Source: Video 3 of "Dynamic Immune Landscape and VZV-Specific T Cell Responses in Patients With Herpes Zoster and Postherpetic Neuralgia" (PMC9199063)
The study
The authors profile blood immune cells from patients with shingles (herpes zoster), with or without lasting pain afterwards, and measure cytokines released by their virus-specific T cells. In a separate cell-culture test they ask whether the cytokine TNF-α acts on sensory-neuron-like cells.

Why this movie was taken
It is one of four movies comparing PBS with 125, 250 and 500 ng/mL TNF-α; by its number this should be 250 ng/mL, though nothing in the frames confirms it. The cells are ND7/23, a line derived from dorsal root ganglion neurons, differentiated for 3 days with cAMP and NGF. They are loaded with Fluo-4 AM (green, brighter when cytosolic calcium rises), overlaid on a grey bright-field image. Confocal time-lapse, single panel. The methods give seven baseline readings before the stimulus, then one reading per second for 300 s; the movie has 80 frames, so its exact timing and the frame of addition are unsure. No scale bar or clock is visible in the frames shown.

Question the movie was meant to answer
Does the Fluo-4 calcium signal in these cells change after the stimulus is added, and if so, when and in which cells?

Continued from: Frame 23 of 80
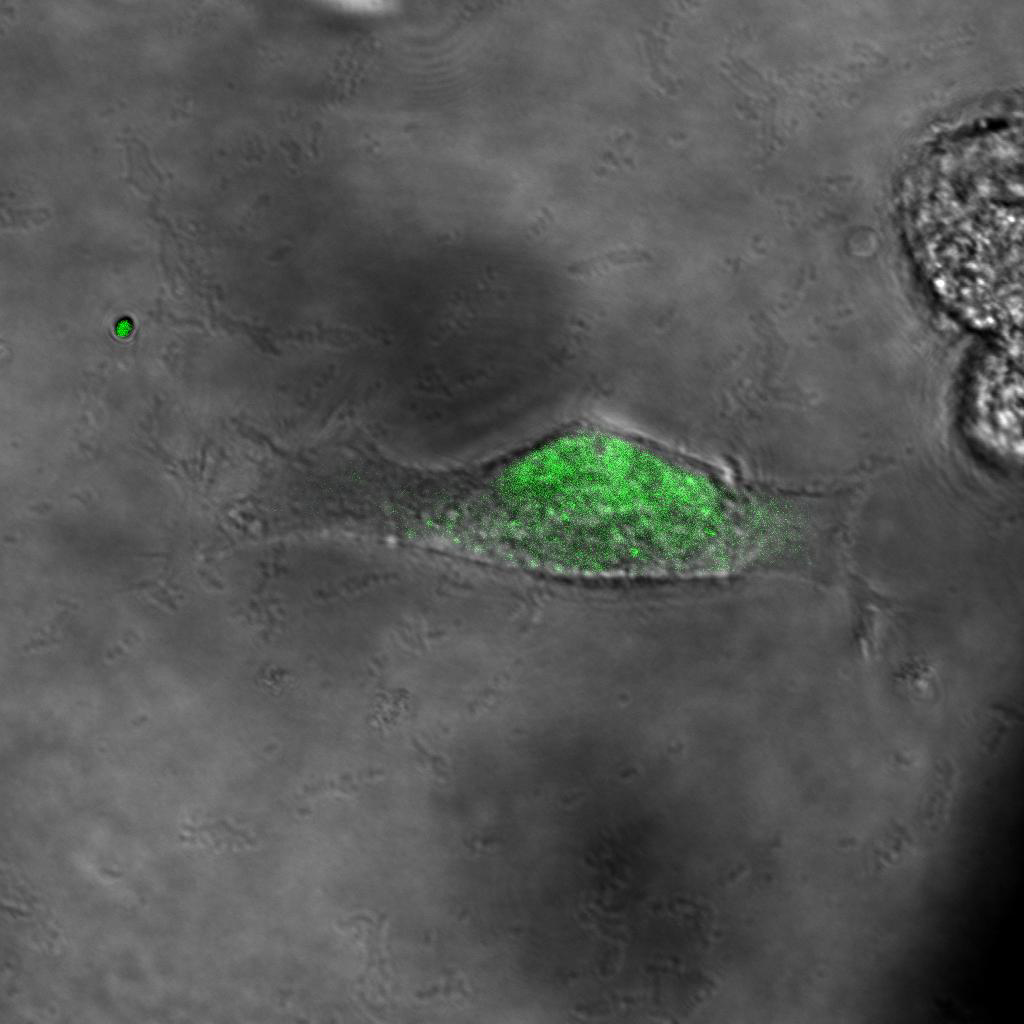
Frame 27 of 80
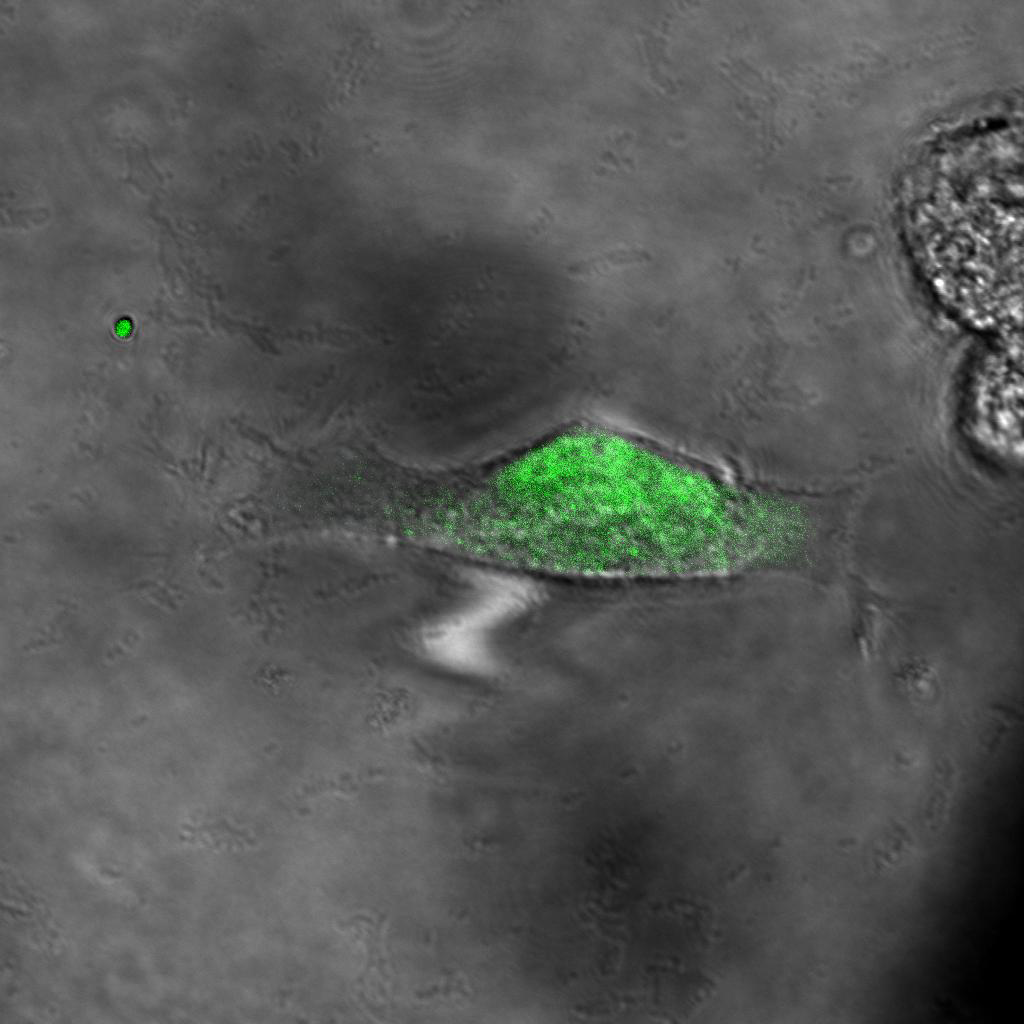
The ND7/23 cell keeps gaining calcium at nearly its earlier pace, so entry or release still exceeds clearance. Fluo-4 rises by about a quarter in the probable nucleus and by more in the granular cytoplasm, and it reaches farther into the process that points away from the rounded cells. There the signal stays sparse and has no moving front, which fits a cell-wide rise reaching the detection threshold in a thin compartment better than a wave of release.

The detached particle also continues to brighten, by about as much as the probable nucleus, so an optical contribution cannot yet be set aside. The larger gains in cytoplasm and processes, and the dark rounded neighbours, argue that it is not the whole story.

An out-of-focus body, probably a loose cell or debris, sweeps over this process and past the soma without an abrupt Fluo-4 change. Its speed shows that the medium is still moving. Continuing shear on mechanosensitive channels therefore remains an alternative to TNF-α, although no calcium step accompanies this passage.

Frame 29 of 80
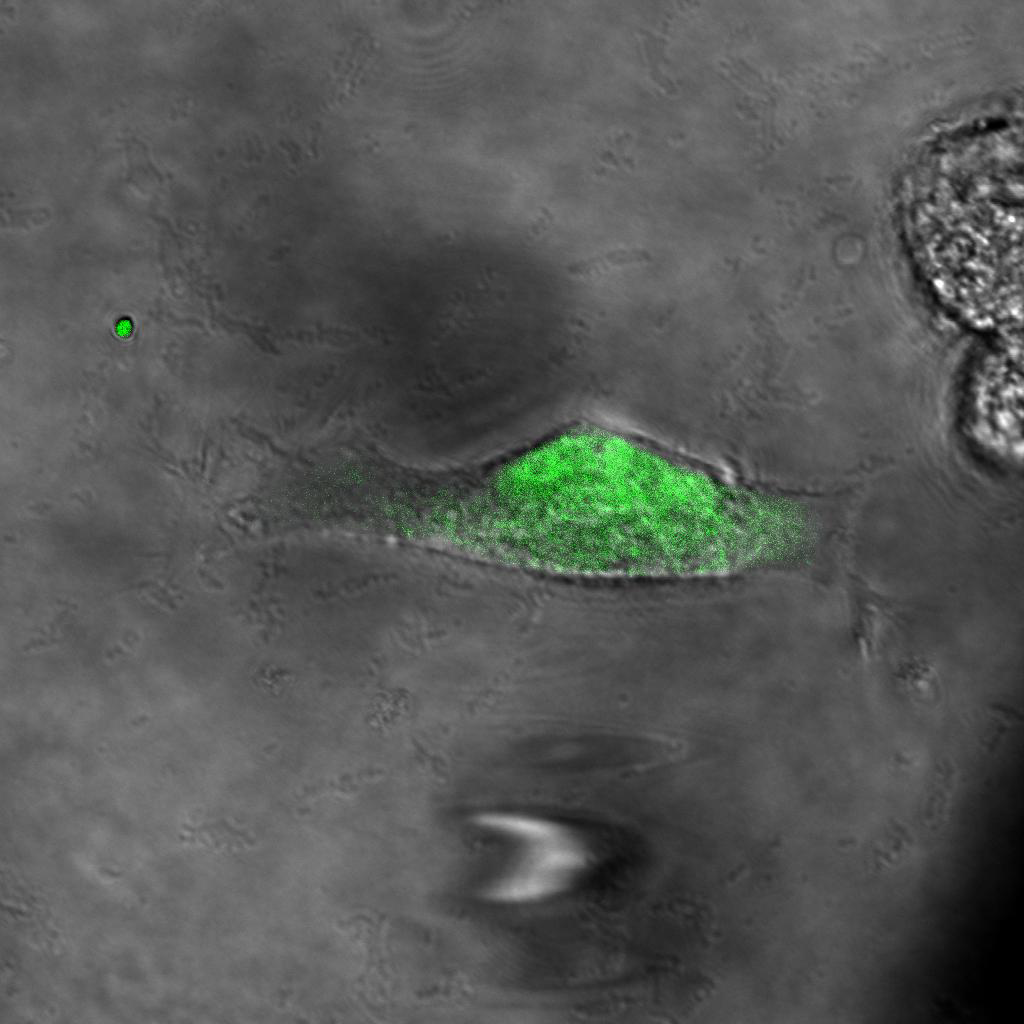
The ND7/23 cell is still gaining calcium, so entry or release continues to exceed clearance. After a slight dip in one frame, Fluo-4 climbs again through the whole cell. The probable nucleus and the granular cytoplasm gain about equally in absolute terms, but the proportional gain is larger in the dimmer cytoplasm (about 15%) and in the process bases (about 30%). Few points in the probable nucleus have reached the display limit, so its smaller proportional change may reflect a real slowing there, or dye that is nearer to being filled with calcium.

The loose body moves well clear of the cell and a second shadow appears behind it, yet the signal shows no lasting fall. Its close passage therefore does not seem to sustain the calcium level, although general flow could still contribute, as could TNF-α signalling. The rounded neighbours remain dark, and the responding cell keeps its shape and attachments.

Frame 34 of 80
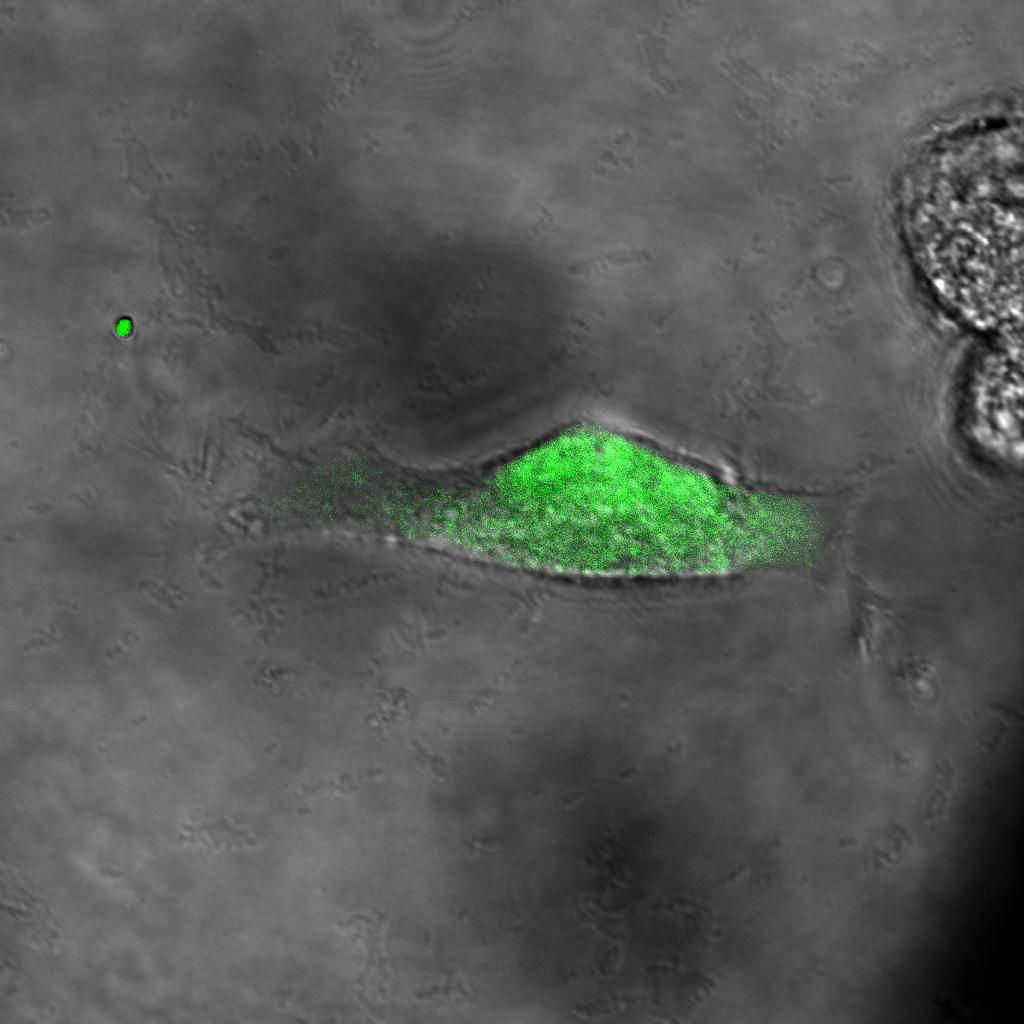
The ND7/23 cell is still gaining calcium, and the rise is slowing only in the probable nucleus. There Fluo-4 adds proportionally less than before, probably because pumps work faster as calcium rises or because the dye nears saturation. The granular cytoplasm keeps brightening at about its earlier pace, by nearly a third, and both process bases gain by half or more. The faint outer part of the process pointing away from the rounded cells nearly doubles. Entry or release therefore still clearly exceeds clearance across the cell.

The fast-moving loose body leaves the field early in this interval, and the remaining shadow stays nearly still, yet the cell's signal does not fall. This weakens direct shear as the continuing drive: in other cells Piezo currents usually inactivate within tens to hundreds of milliseconds. TRP channels or ATP released by flow could still outlast it, so TNF-α is not proven.

The cell neither blebs nor rounds up, giving no sign of membrane damage, and the rounded neighbours remain unresponsive.

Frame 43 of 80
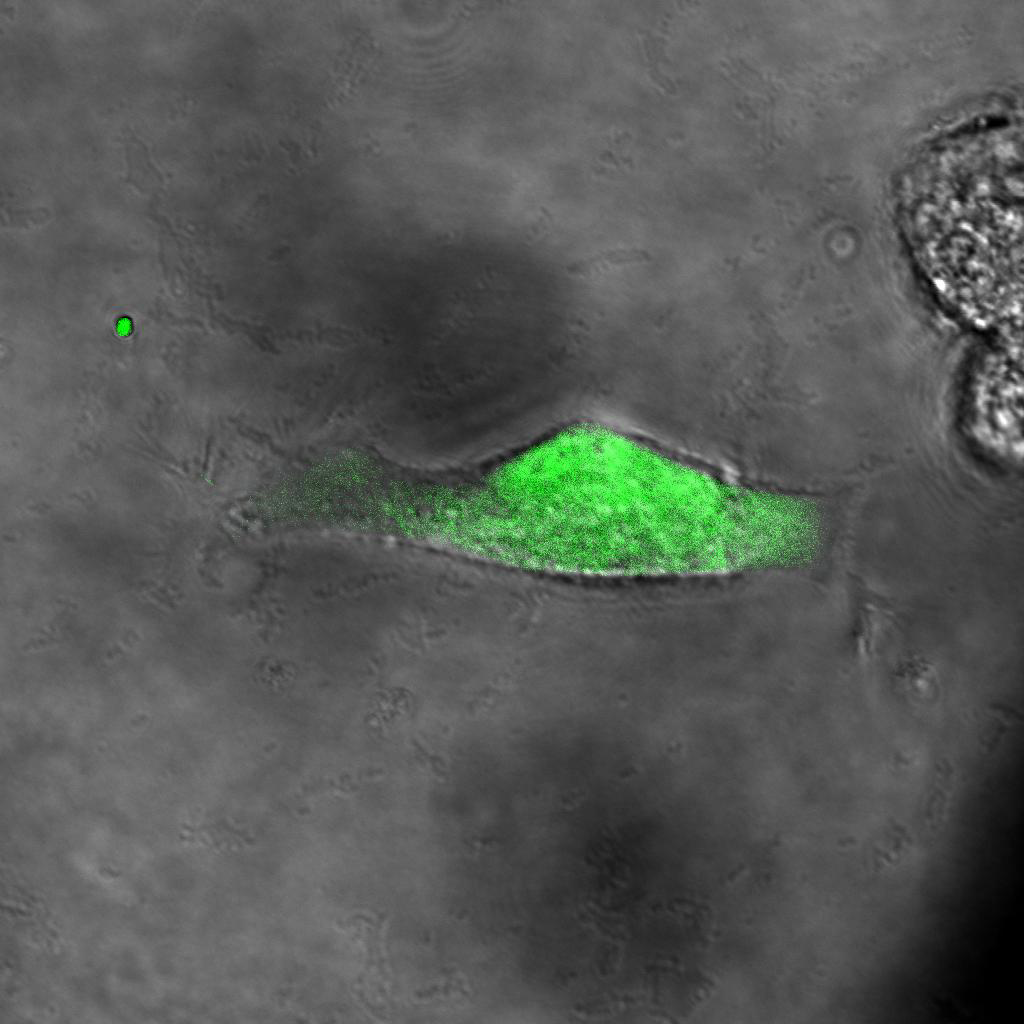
The ND7/23 cell's calcium first levels toward a plateau and then climbs again. Fluo-4 rises little between about frames 37 and 41, then gains about 10% in the probable nucleus, nearly a fifth in the granular cytoplasm and more in both processes by frame 43. The process pointing away from the rounded cells continues its gain and is denser along its length. No front moves along it, so calcium is probably rising throughout the cell, with entry or release briefly pulling ahead of clearance again. The probable nucleus looks almost solid, and the display now clips its brightest parts, hiding part of any further rise there.

The large shadows stay still and only a small ring-like particle drifts slowly, so the rise is outlasting the strong flow. The detached particle has stopped brightening, and debris on the dish now hardly changes its appearance, so drift does not explain this late gain. A slower signal, such as TNF receptor kinases acting on channels, or store-operated entry, fits, though neither is shown. Ongoing cleavage of leftover Fluo-4 AM would not be expected to add a step. The cell keeps its shape and the rounded neighbours remain dark.

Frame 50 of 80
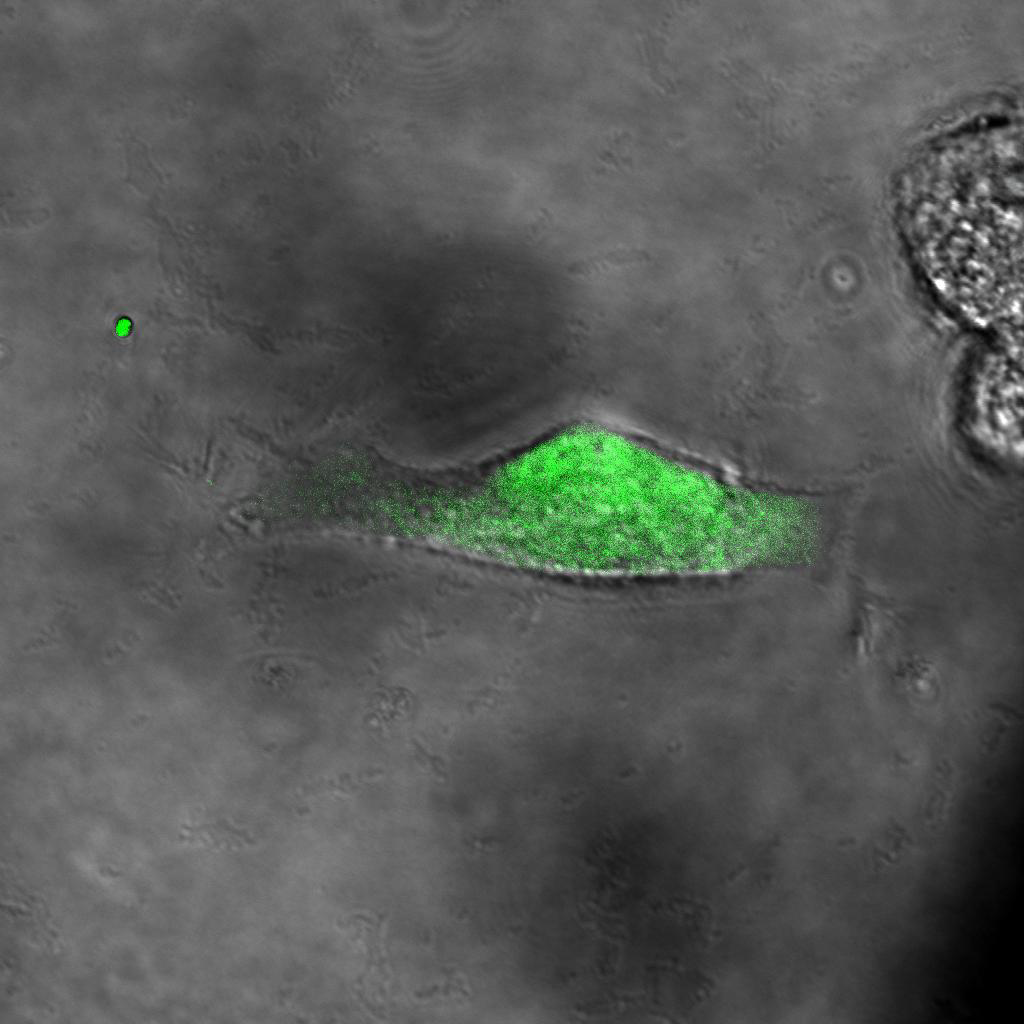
The ND7/23 cell holds its calcium peak for a few frames and then passes it, so clearance comes to exceed entry or release. Fluo-4 stays at its maximum to about frame 46, then declines across the probable nucleus, the granular cytoplasm and both processes. By frame 50 the probable nucleus has turned from almost solid to mottled and has lost about 15%, the cytoplasm about a fifth, and the outer process pointing away from the rounded cells more than half of its faint signal. All remain far above baseline.

Pumps and exchangers, probably helped by ER and mitochondrial uptake, could produce this fall as channels inactivate or store release wanes. Because the decline is cell-wide with no receding front, the drive is probably weakening throughout the cell.

Cleavage of leftover dye would only add signal, so it cannot explain the reversal. Bleaching or dye loss could contribute; the still-bright detached particle is a poor control because its centre is clipped by the display. The cell's outline and the debris on the dish keep their appearance, which argues against a focal shift, and the rounded neighbours remain dark.

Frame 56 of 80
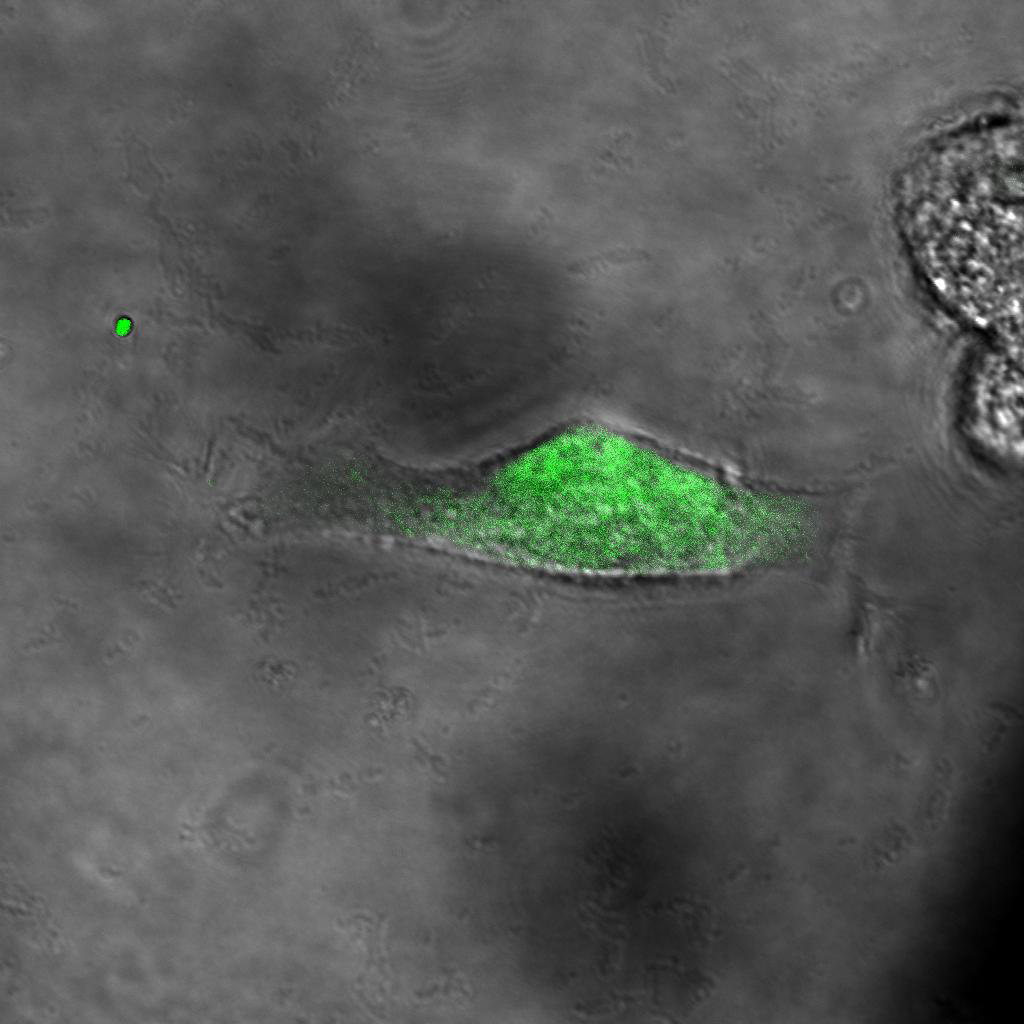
The ND7/23 cell keeps lowering its calcium, but slowly, so clearance outpaces entry or release only slightly. Fluo-4 thins gradually in the granular cytoplasm and both processes, most clearly in the process pointing away from the rounded cells, while the probable nucleus stays brightest and loses less. Dark vesicle-sized gaps show more clearly again as the cytosolic signal around them weakens.

If the drive had stopped altogether, the pumps would probably clear calcium faster than this, so some entry or store release likely persists. Mitochondria may also prolong the fall: in dorsal root ganglion neurons they take up calcium during a large rise and return it slowly afterwards. The movie cannot distinguish these sources, and bleaching could still add to the fading.

The signal remains far above baseline, and the cell keeps its outline and attachments, with no sign of lysis or abrupt dye loss. The upper rounded neighbour shows a first trace of diffuse Fluo-4 at the cut-off edge from about frame 53, too faint to call a response; the lower neighbour remains dark.

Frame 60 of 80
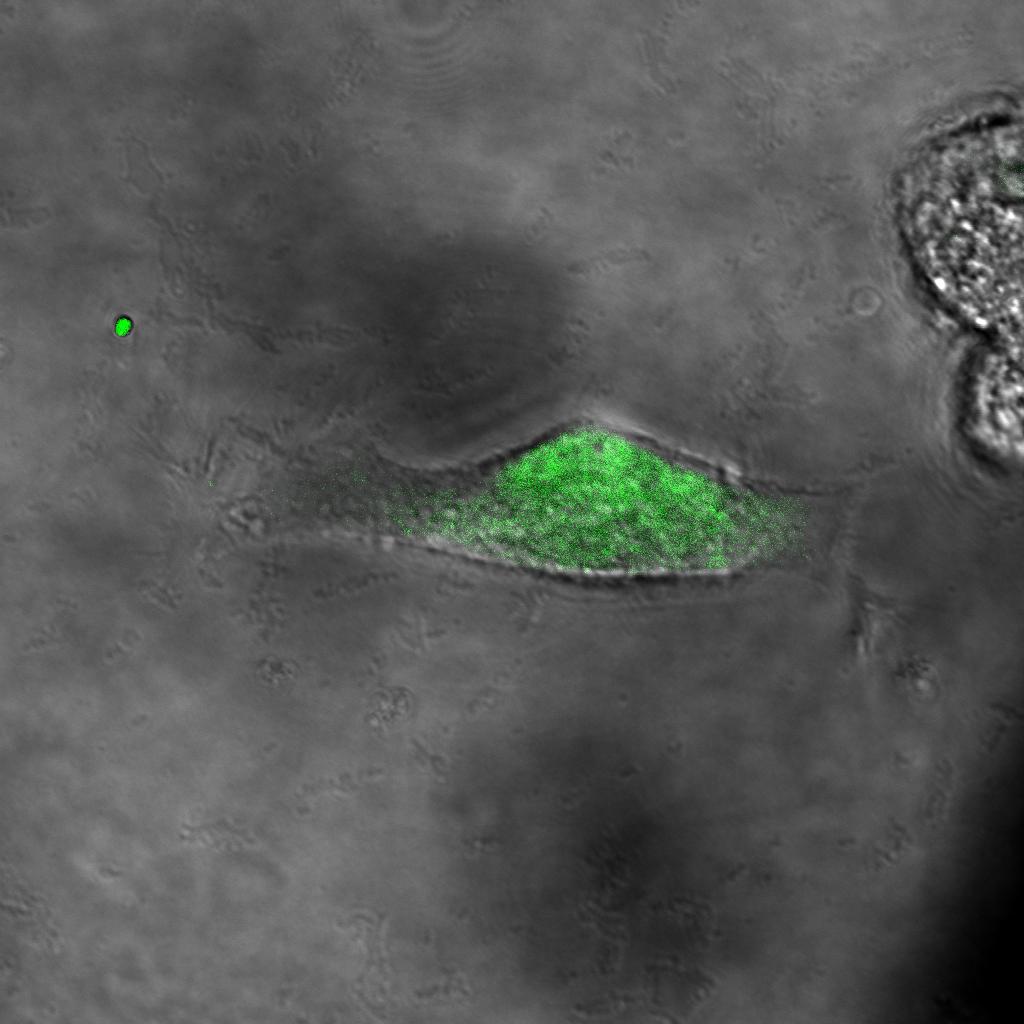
The upper rounded neighbour may be starting its own calcium rise while the bipolar ND7/23 cell continues to recover. Its trace of diffuse Fluo-4 at the cut-off edge strengthens almost threefold over these frames and becomes a visible patch in the last two. It is broader than the isolated specks of the first frames and lies elsewhere in the cell, so the earlier reading of this cell as unresponsive or poorly loaded may need correcting. A dye-filled compartment moving into focus is also possible.

A late start would fit cells with different receptor levels or calcium stores responding to the same stimulus at different times. ATP released by neighbouring cells could also do this, but no spreading signal is seen.

The bipolar cell loses about a sixth of its soma Fluo-4, and proportionally more from both processes, so clearance still only modestly exceeds entry or release. A small dark gap, perhaps a nucleolus, remains clear in the brighter probable nucleus. The opposite trends in the two cells argue against a uniform change in illumination or detection.

